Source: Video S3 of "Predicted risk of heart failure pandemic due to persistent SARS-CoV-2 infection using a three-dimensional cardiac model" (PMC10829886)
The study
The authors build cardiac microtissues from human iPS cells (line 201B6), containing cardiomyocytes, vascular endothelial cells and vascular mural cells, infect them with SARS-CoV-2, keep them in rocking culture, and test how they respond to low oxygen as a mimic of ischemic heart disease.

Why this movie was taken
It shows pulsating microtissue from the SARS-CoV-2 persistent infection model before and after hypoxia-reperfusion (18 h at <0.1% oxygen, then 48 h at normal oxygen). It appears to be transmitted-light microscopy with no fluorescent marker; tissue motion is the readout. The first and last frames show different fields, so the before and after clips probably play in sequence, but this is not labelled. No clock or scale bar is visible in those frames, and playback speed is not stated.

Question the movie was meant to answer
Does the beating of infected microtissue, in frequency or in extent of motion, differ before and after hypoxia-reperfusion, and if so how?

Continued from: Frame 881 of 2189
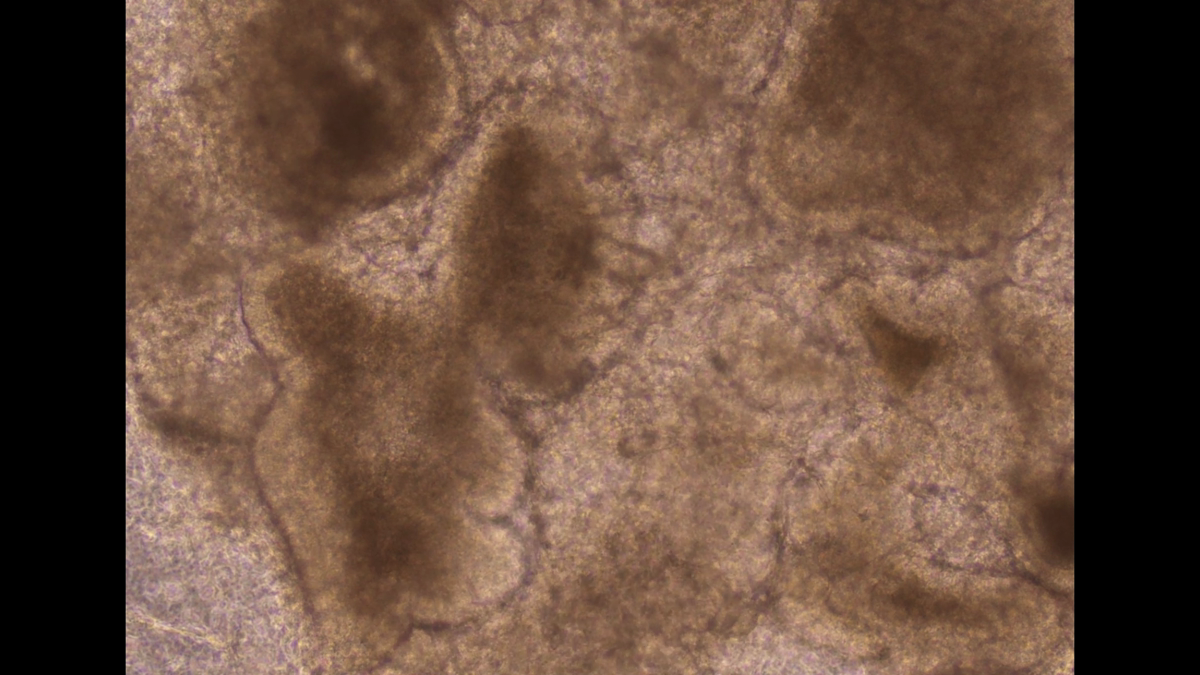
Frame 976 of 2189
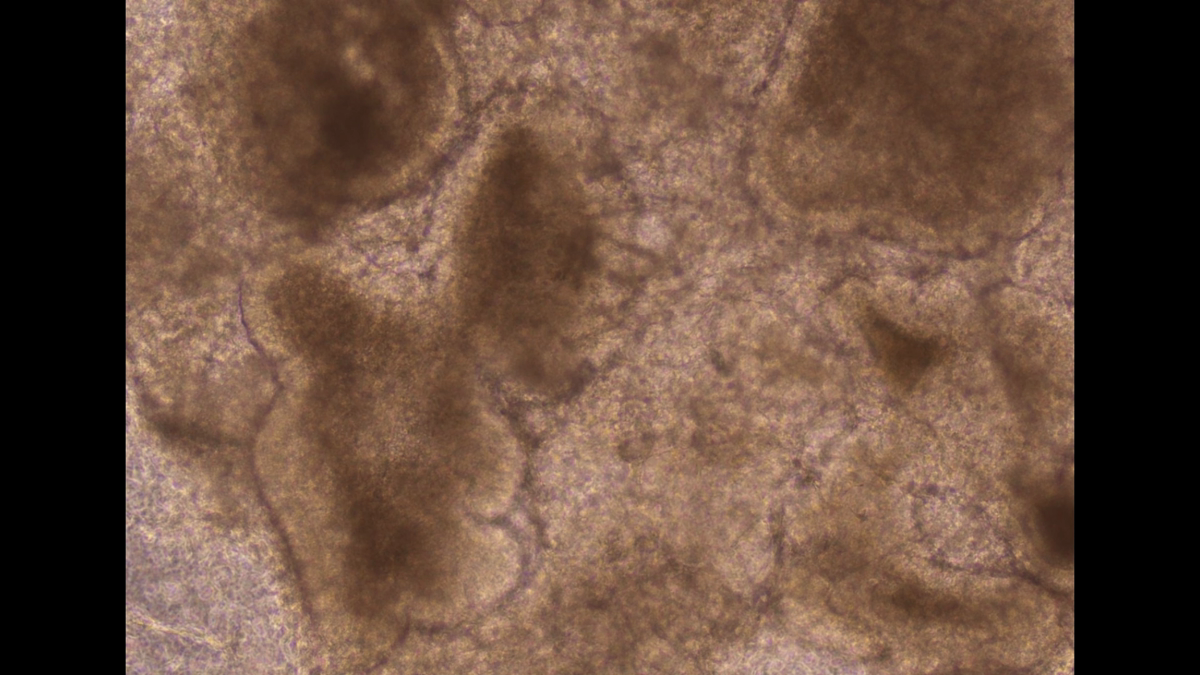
The infected tissue has relaxed again, completing the fifth full beat of the before clip. It peaks near frame 888 and is back at rest by about 905: the thinner tissue regains its mottling, its curved fold fades and the strand along its far edge softens. The cardiomyocytes have let go quickly, probably by pumping calcium back into stores, with the stretched sheet recoiling to the same form as before. About 70 frames of rest follow.

The infected baseline can now be described. Onsets came about 168, 172, 132 and 184 frames apart, a mean of 164 with one early beat, while every beat reached nearly the same size. Each excursion lasted some 32 to 36 frames, about 16 of them above half-peak. Steady size with variable timing suggests that each firing recruits the same tissue, and that the variation lies in pacemaking rather than in force. Infection's own effect cannot be judged from this clip alone.

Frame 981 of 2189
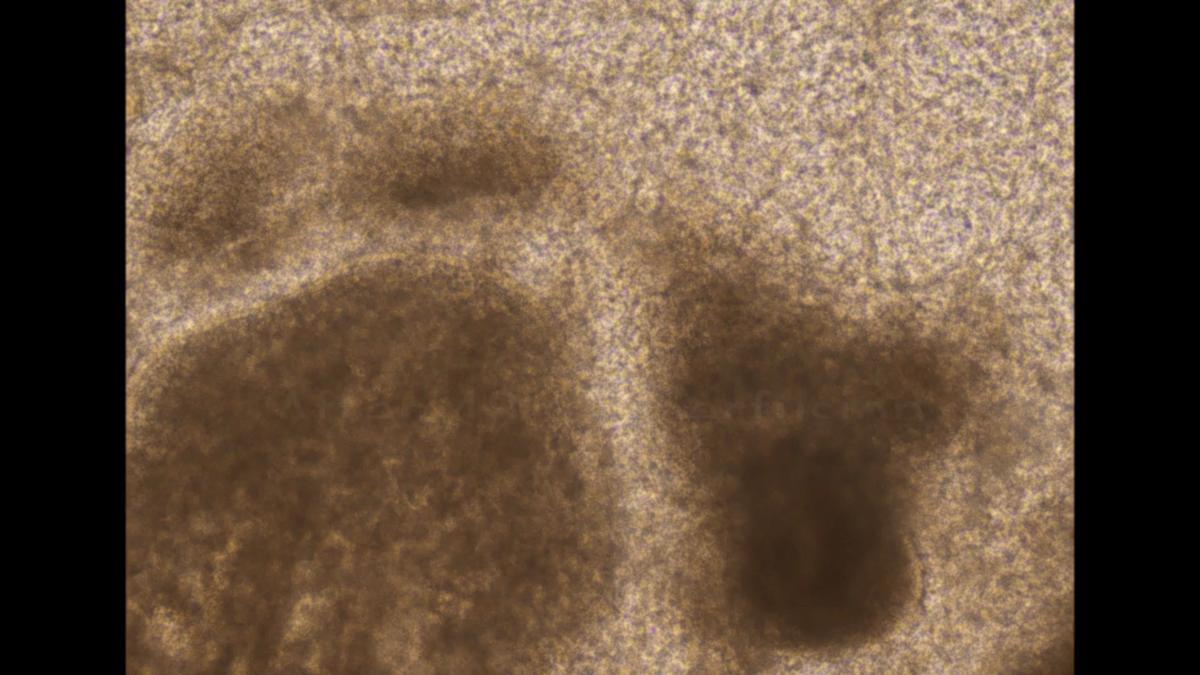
The infected tissue is now probably seen after hypoxia-reperfusion: the movie has cut to a different field, and a faint emerging caption ends in "erfusion". The change of shape is therefore not a contraction, and the before clip ends with the tissue at rest.

Here, large, dense masses of tissue remain, one broad and one with a very dark core, separated by a thin, pale strip and bordered by a wide, pale region with few recognisable structures. These gaps could reflect cell loss or retraction after oxygen deprivation, but uneven tissue or the choice of field would look the same. The dark core shows thickness blocking light, not necrosis.

In heart muscle generally, 48 h of oxygen can restore ATP and calcium pumping in surviving cells, while damaged mitochondria or lost cells leave contraction weak. This view shows that tissue persists, not that it beats. Because field and perhaps geometry differ, beat timing will compare more safely than excursion.

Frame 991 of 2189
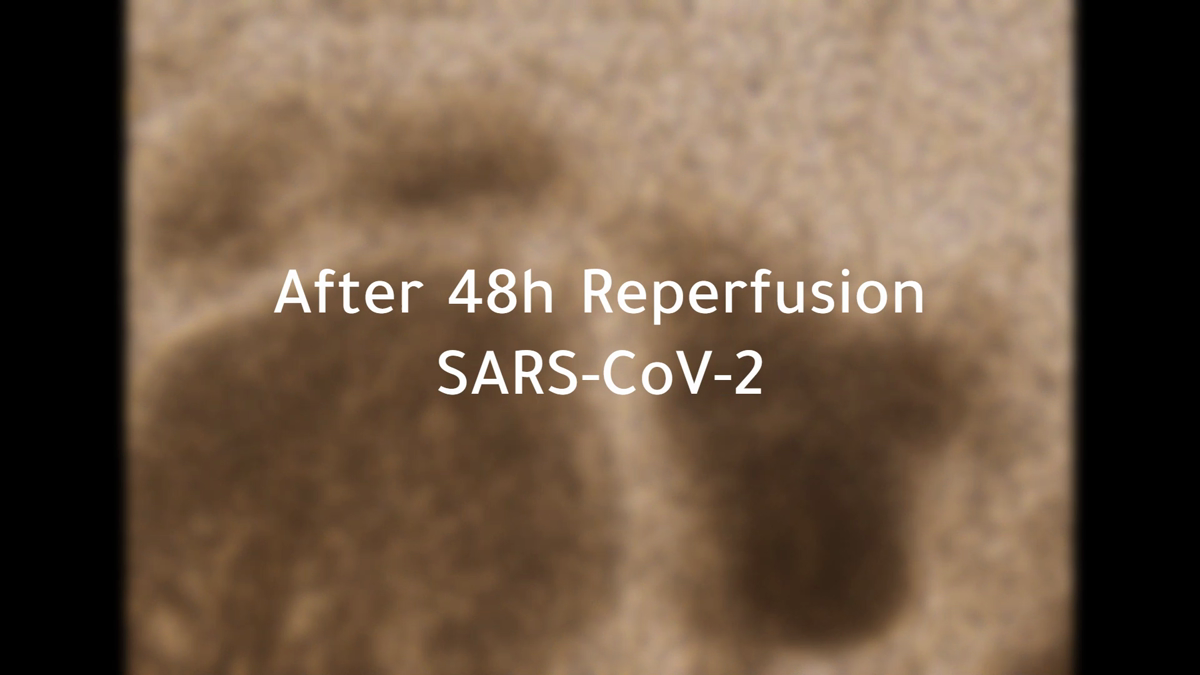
This infected tissue has come through 18 h with almost no oxygen and then 48 h of reoxygenation: the caption now confirms the stage inferred in the last note. The broad mass, the dark-cored mass and the pale strip between them keep their outlines and spacing, so no contraction can be followed. The fading granularity is title blur, not cell breakdown. Ten frames are shorter than one earlier twitch, and the picture may be frozen behind the title, so this stillness says nothing about arrest.

The timing matters for reading what follows. In heart muscle generally, the oxidative burst, calcium overload and mitochondrial pore opening of reperfusion peak within minutes to hours. By 48 h, any beating should mainly reflect which cardiomyocytes survived, how well they recovered and whether they remain electrically coupled. A persistent deficit would therefore suggest lasting injury or cell loss more than acute energy shortage, though motion alone could not separate these.

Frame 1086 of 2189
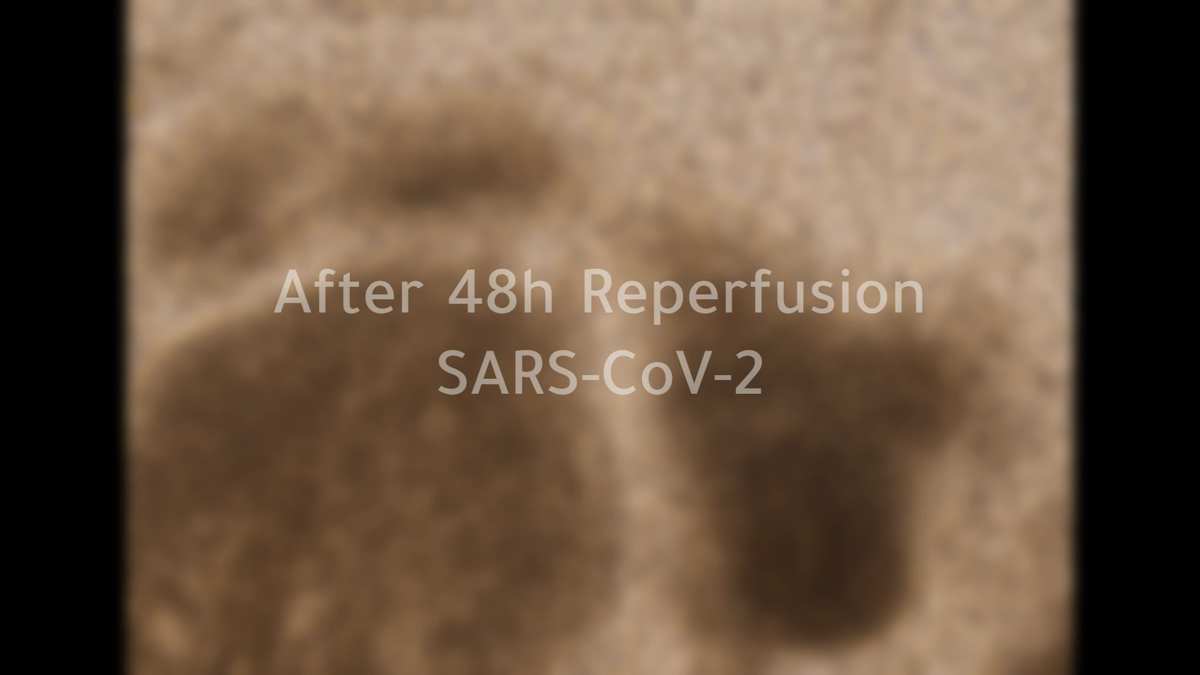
The reperfused, infected tissue shows no contraction that can be followed over these 95 frames: the broad mass, the dark-cored mass and the pale strip between them keep the same outlines and spacing throughout, and only the title fades.

This is not yet a sign of lost beating. Before hypoxia, beats began 132 to 184 frames apart, so even an unchanged rhythm could leave a pause this long, and the picture may be frozen behind the title. If it is live, a beat of the earlier size would probably have disturbed even the blurred picture, whereas a much weaker one could pass unseen.

The pale strip is worth watching once the view clears. If cardiomyocytes in either mass still shorten, its width may change with each beat; if tissue bridges it, the two masses could also move together. Whether they remain mechanically or electrically joined cannot be told yet.

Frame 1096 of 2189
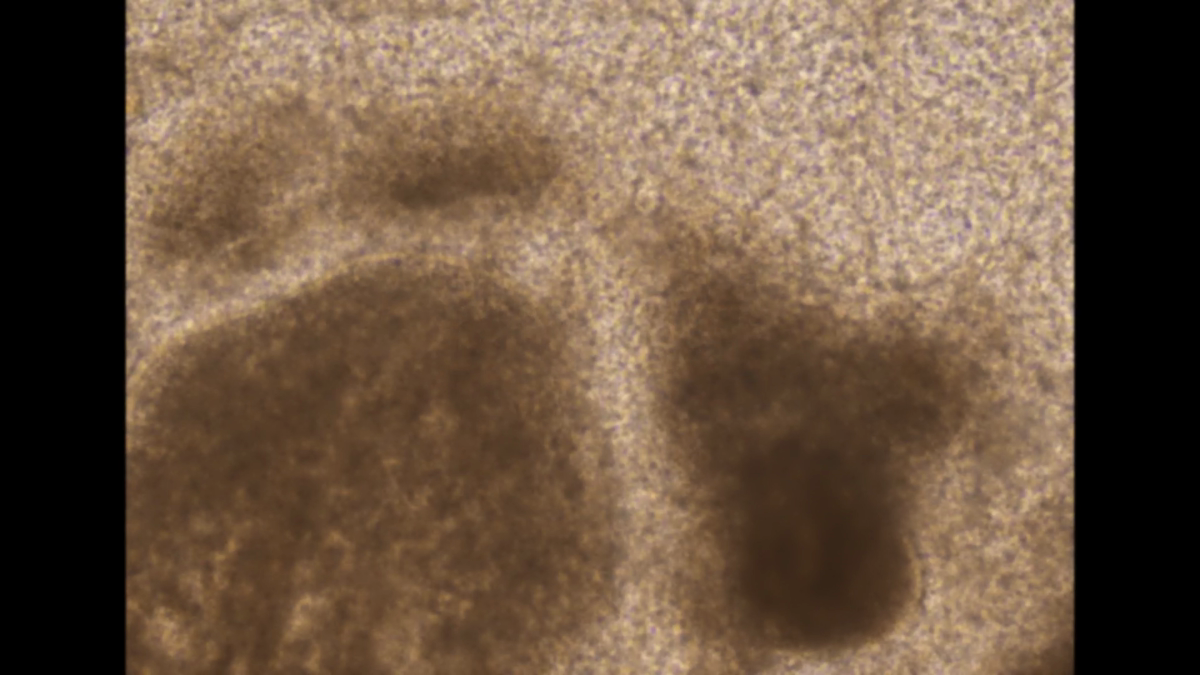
The reperfused, infected tissue shows no beat that can be followed here: both large masses and the pale strip keep their outlines and spacing while the title blur clears. Ten frames fit easily within the pauses seen before hypoxia, so this says nothing about lost beating.

The clearer view says more about how force might travel. The broad mass has a smooth, rounded upper border, as cohesive tissue often does when cells pull inward together, while the dark-cored mass fades gradually into its surroundings along its upper side. The pale strip shares the fine speckle of the open region beyond, so it is probably the same thin cell layer or bare culture support rather than thick muscle. If so, the two masses may be only weakly coupled across it and could beat separately, although hazier tissue near the strip's upper end may still connect them.

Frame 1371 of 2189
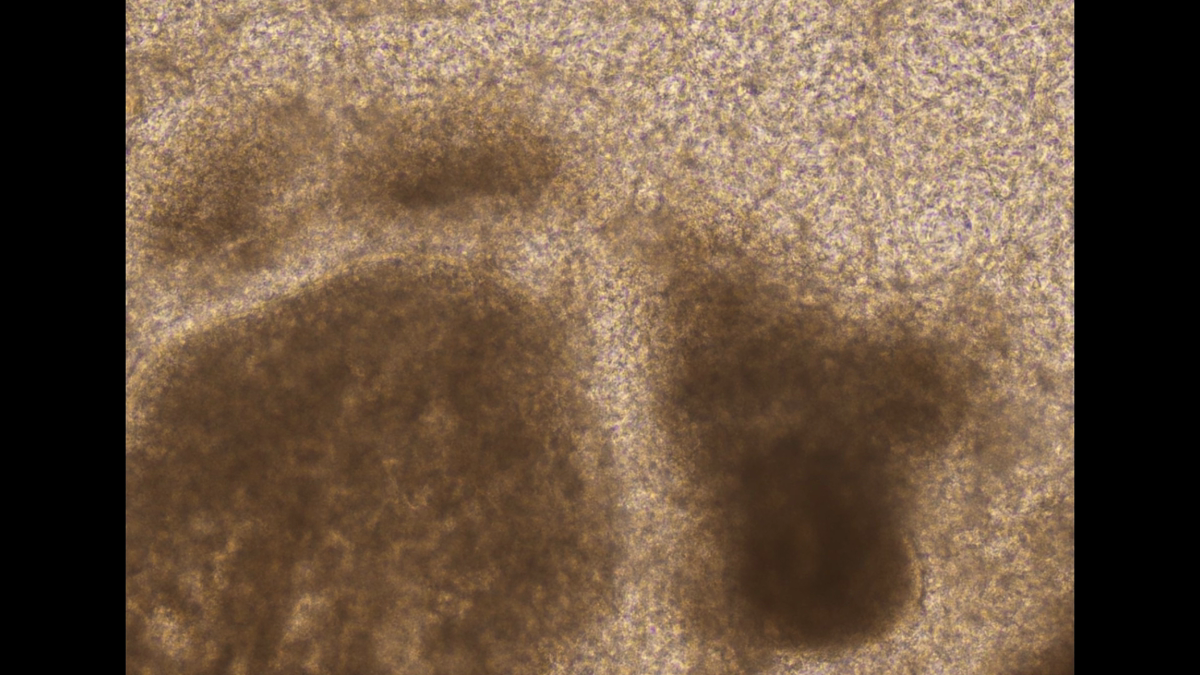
The reperfused, infected tissue is still beating, but weakly. Two twitches occur in this interval, beginning just after frames 1189 and 1329, peaking near 1199 and 1337, and released within about 20 to 24 frames. The onsets are 140 frames apart, slightly closer than the pre-hypoxia average of 164, so spontaneous firing has survived or returned.

The motion has shrunk to about a fifth of its former excursion. It is clearest in the small lobe beside the broad mass, which draws inward, and along the upper edge and tip of the dark-cored mass. The pale strip shifts with them; the broad mass and the open region beyond hardly move. All these regions start together within about four frames, so tissue probably still links the two sides, electrically or by drag.

In iPS-derived cardiomyocytes, reoxygenation restored beating quickly while sarcomere damage persisted (PMC9792238). A similar split could apply here, but lost cardiomyocytes, weak calcium release, stiff thick tissue or the different field could also reduce visible motion.

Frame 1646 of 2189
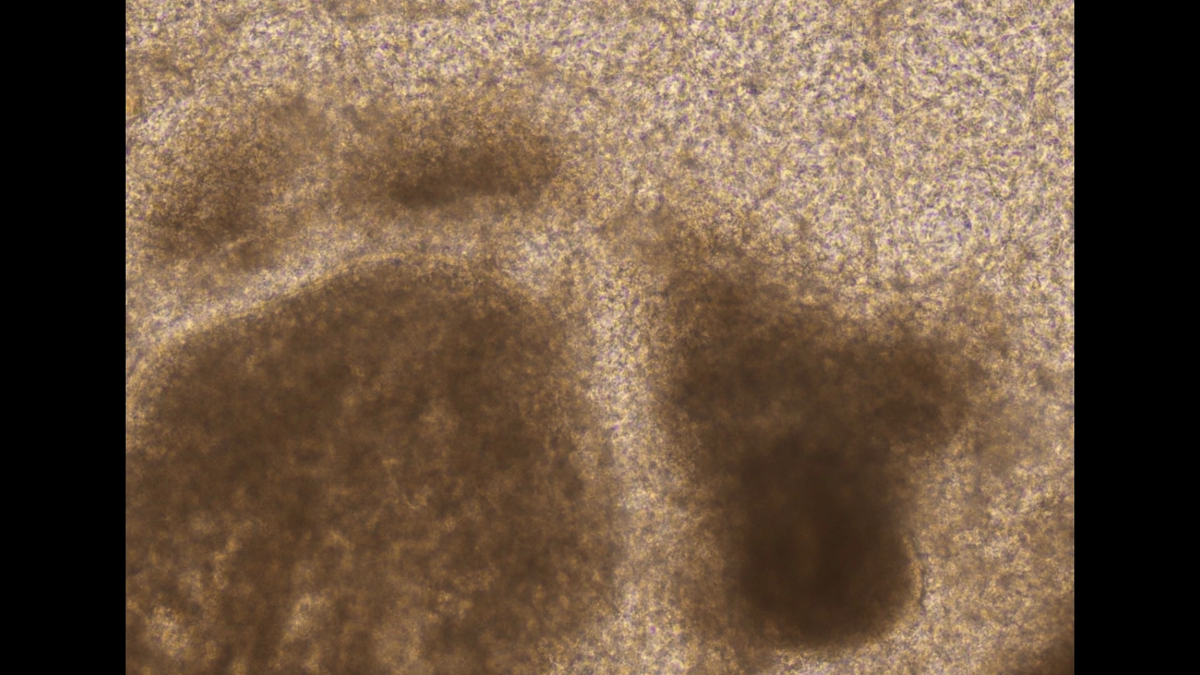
The reperfused, infected tissue beats twice more and has just relaxed. The twitches begin just after frames 1477 and 1625, peak near 1484 and 1634, and are over by about 1497 and 1645. With the earlier pair, intervals are now 140, 148 and 148 frames, more even than before hypoxia and slightly shorter. Pacemaking is therefore not the obvious deficit in this field.

Each twitch has nearly the same small size and draws on the same places: the small lobe beside the broad mass and the border of the dark-cored mass. Each is also brief, about nine frames above half-peak against about 16 before. A smaller, shorter twitch would fit less calcium released per beat or fewer cardiomyocytes shortening, though weak motion in thick tissue may also drop out of sight sooner.

Between beats the outlines return to the same place, which argues against ongoing retraction or breakup over this stretch. The broad mass scarcely moves, so its cells may be silent, dead, or shortening against a load too stiff to show; transmitted light cannot distinguish these.

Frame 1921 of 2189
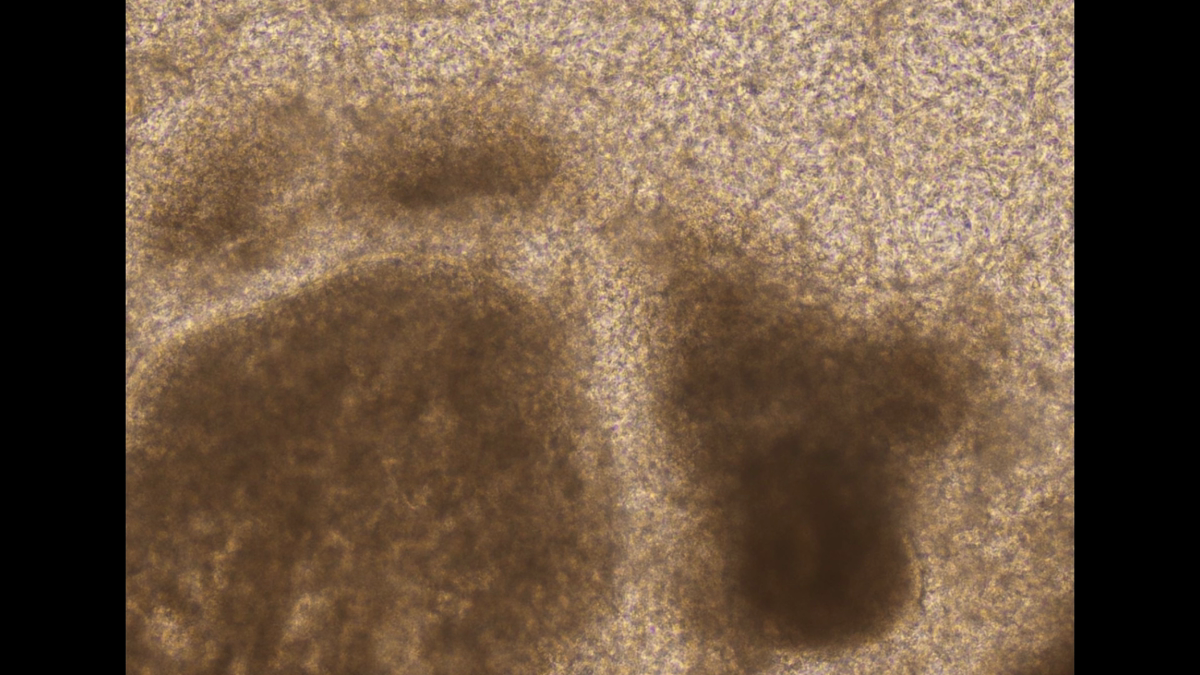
The reperfused, infected tissue beats once here, and is at rest as the interval ends. The twitch begins just after frame 1769, peaks near 1777 and is released by about 1789, some 144 frames after the previous onset. The rhythm remains as even as before.

The small lobe beside the broad mass draws inward again and moves farthest; the pale strip moves about two-thirds as far, and the edge and tip of the dark-cored mass about half as far. They start within the same four-frame step. Motion on both sides of the strip at once is hard to explain by two unlinked pacemakers running in step, so the masses probably share activation, or one pulls the other through tissue spanning the strip. The open region beyond moves little, so this is not a jolt of the whole view.

The strands inside the broad mass barely shift. That mass could be dragged passively, and its own cardiomyocytes may contribute little. Firing and coupling thus appear partly preserved, while shortening that can be seen remains small.

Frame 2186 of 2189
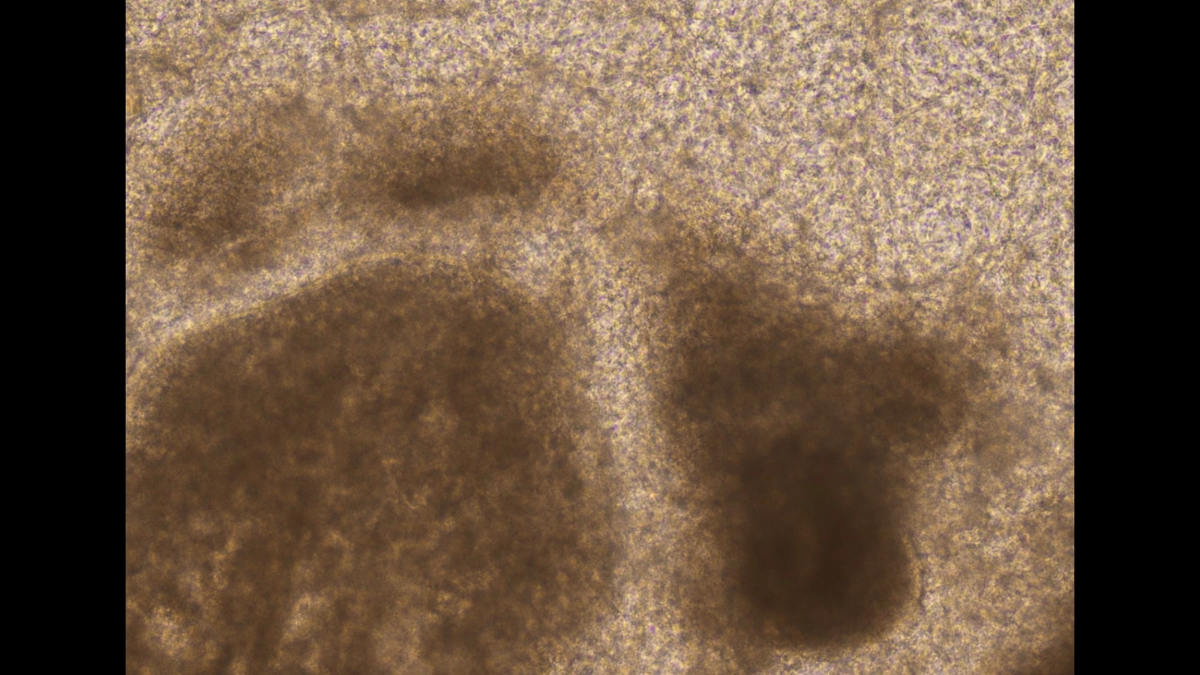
The reperfused, infected tissue beats twice more and ends the movie in a normal pause. Twitches begin just after frames 1921 and 2069 and peak near 1930 and 2078, making seven since the title cleared. Intervals run from 140 to 152 frames, a mean of 147, against 164 before hypoxia with a spread of 132 to 184. This infected model therefore fires about as often as before, or slightly more often, and more regularly.

What has fallen is the extent of motion. Each twitch moves the tissue about a fifth as far and is roughly half as long, without growing or fading across the clip. Pacemaking has survived while visible shortening has not, which points toward fewer working cardiomyocytes, damaged sarcomeres or smaller calcium release more than toward failed firing.

The different, thicker field remains the main caution: stiff or dense tissue could hide contraction, and one field may not represent the whole tissue. The uninfected movie is needed to tell whether infection made the loss of excursion worse.

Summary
This tissue works as a mechanically joined network: cardiomyocytes fire spontaneously, calcium release shortens their sarcomeres, and attached tissue carries the pull. That chain is known physiology; the movie shows only its motion. Before hypoxia, infected mounds and thinner tissue form a connected sheet that beats five times, beginning near frames 217, 385, 557, 689 and 873. Granular tissue beside the lobed mound's foot moves first and farthest, the thin patch folds, and the mounds follow with smaller excursions; each beat is over in about 32 to 36 frames. From frame 981 the movie shows another field, after 18 h of hypoxia and 48 h of reoxygenation. This tissue still beats, seven times between about 1189 and 2089, but with small, brief twitches, clearest in the small lobe beside the broad mass and along the dark-cored mass. Firing has persisted while visible shortening is much reduced. Playback speed is unknown, so frames cannot be converted to seconds.

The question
Yes, beating differs, mainly in extent. Onsets came 132 to 184 frames apart before (mean 164) and 140 to 152 after (mean 147), so the rate is about 10% higher and more regular. Tissue excursion falls to about a fifth, and time above half-peak from about 16 to 9 frames: compare resting frame 673 with contracting 701, and 1325 with 1337. In the matching uninfected movie, beats go from roughly 260 to 350 frames apart before to about 63 after, with similar typical excursion. The infected tissue thus lacks that rate increase and loses motion. Each condition is one tissue with different fields before and after, thickness differs, and equal magnification and playback speed are assumed, so a causal role for infection is suggested, not proved.

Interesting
1. Rate and excursion separate after reperfusion: firing continues while motion shrinks. In iPS-derived cardiomyocytes, reoxygenation restored beating while sarcomere disruption worsened (PMC9792238), so contractile damage is plausible; cell loss, weak calcium release or a stiffer, thicker field are alternatives. The separation is fairly certain here, its cause is not. Calcium imaging with force measurement and sarcomere staining of the same field before and after would test it.

2. Pre-hypoxia rhythm includes one early beat (132 frames) followed by the longest interval (184), yet its size is unchanged; afterward the rhythm is steadier. This could be pacemaker reset, a second focus or chance. The timing is certain, but five beats are too few to call it arrhythmia. Longer recordings on electrode arrays, with and without infection, would show whether it recurs.

3. Each baseline beat follows the same path, from granular tissue beside the lobed mound toward the cluster and the mound beyond, over several frames. The order is fairly certain; whether it is electrical conduction or mechanical drag is not. After reperfusion, tissue on both sides of the pale strip still starts together, suggesting linkage across it. Voltage or calcium mapping, with contraction blocked, would separate the two.

